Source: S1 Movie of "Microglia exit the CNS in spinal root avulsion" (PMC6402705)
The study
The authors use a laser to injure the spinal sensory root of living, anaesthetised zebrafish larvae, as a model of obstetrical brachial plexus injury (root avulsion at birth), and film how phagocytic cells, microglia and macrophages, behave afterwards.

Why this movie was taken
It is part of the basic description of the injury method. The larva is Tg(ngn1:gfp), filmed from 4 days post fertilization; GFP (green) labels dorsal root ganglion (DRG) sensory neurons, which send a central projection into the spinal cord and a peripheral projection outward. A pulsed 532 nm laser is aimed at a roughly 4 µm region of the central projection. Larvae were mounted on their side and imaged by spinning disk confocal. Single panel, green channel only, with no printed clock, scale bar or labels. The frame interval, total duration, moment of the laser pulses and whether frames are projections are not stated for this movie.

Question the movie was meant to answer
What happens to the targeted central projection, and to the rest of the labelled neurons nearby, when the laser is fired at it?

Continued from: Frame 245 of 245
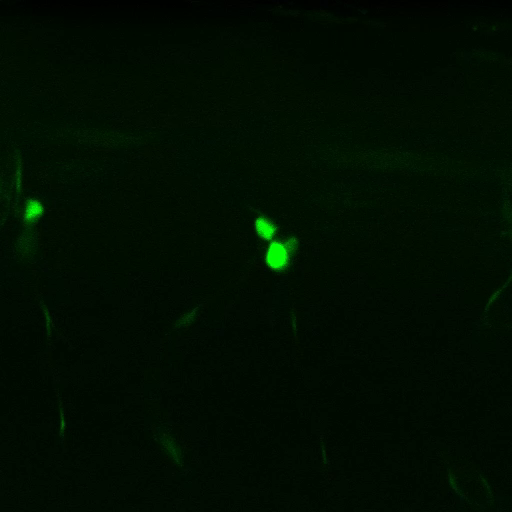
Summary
Dorsal root ganglion (DRG) neurons carry somatic signals from skin and muscle through a peripheral axon, then into the spinal cord through a central axon. Times are frame numbers because no interval is given.

From frames 1 to 64 the operator appeared to reposition and refocus the larva; the first 25 or so are nearly one unchanging picture. The targeted ganglion, with three labelled somata, came to the centre by frame 46; earlier disappearances of its axon were motion blur or defocus. Focus sweeps showed superficial upper somata and a deeper tract, so the root probably slopes medially.

From frames 65 to 222 the central axon was intact, smooth and GFP-filled, especially clearly at 166–222. At frame 223 it abruptly became a short tilted stub, its distal course no longer visible, while the two ganglia shifted toward each other and the sensory tract lost signal beside the root. By frame 245 neither the projection nor the tissue shape had returned. The somata, the peripheral axon segment and the neighbour's central axon remained.

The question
The laser most likely severed the targeted central projection. The axon is continuous at frame 222, interrupted at 223 and still absent at 245. Defocus alone is a poor explanation: in earlier sweeps with the tract equally dim, the axon still ran well past the upper soma. All three somata keep most of their GFP, and the peripheral segment and neighbouring root persist.

The movie answers this only partly. The pulse is not marked, and the tissue deforms, so a local tilt may hide some of the distal axon. Visible loss is also not clearly confined to the root, because a nearby tract stretch dims at the same moment. GFP retention argues against ruptured somata but does not show that the cells are healthy. Distal degeneration, later neuronal death and regrowth are beyond this recording; in related zebrafish injuries, the cut axon retracts to its soma within an hour (PMC6996490).

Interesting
1. Two segments deform at frame 223, bringing the ganglia about 7% closer, and have not recovered by 245. A brief twitch should relax, so sustained contraction, swelling or lost tension deserve testing. The movement is certain; its cause is not. Repeat with a muscle paralytic, off-target pulses and fast calcium imaging of muscle and DRG neurons.

2. The tract between the targeted root and its neighbour's segment falls from about half to two thirds of the signal farther along to about a tenth. The pulse may damage central fibres at the entry zone, or the deformed tract may dip out of focus. Image full depth stacks before and after cuts and near misses, with a separate label for the tract.

3. After the hit, the upper soma slides and tilts toward the neighbouring ganglion, and the targeted somata dim by about 17–25% against 7% in the neighbour. Intact central axons may hold somata under tension, and the cut end may leak GFP before sealing. My confidence is low, since the brightest somata are saturated and the focus may drift. Track somata in 3D, with an unsaturated marker and a dye that enters only broken membranes.

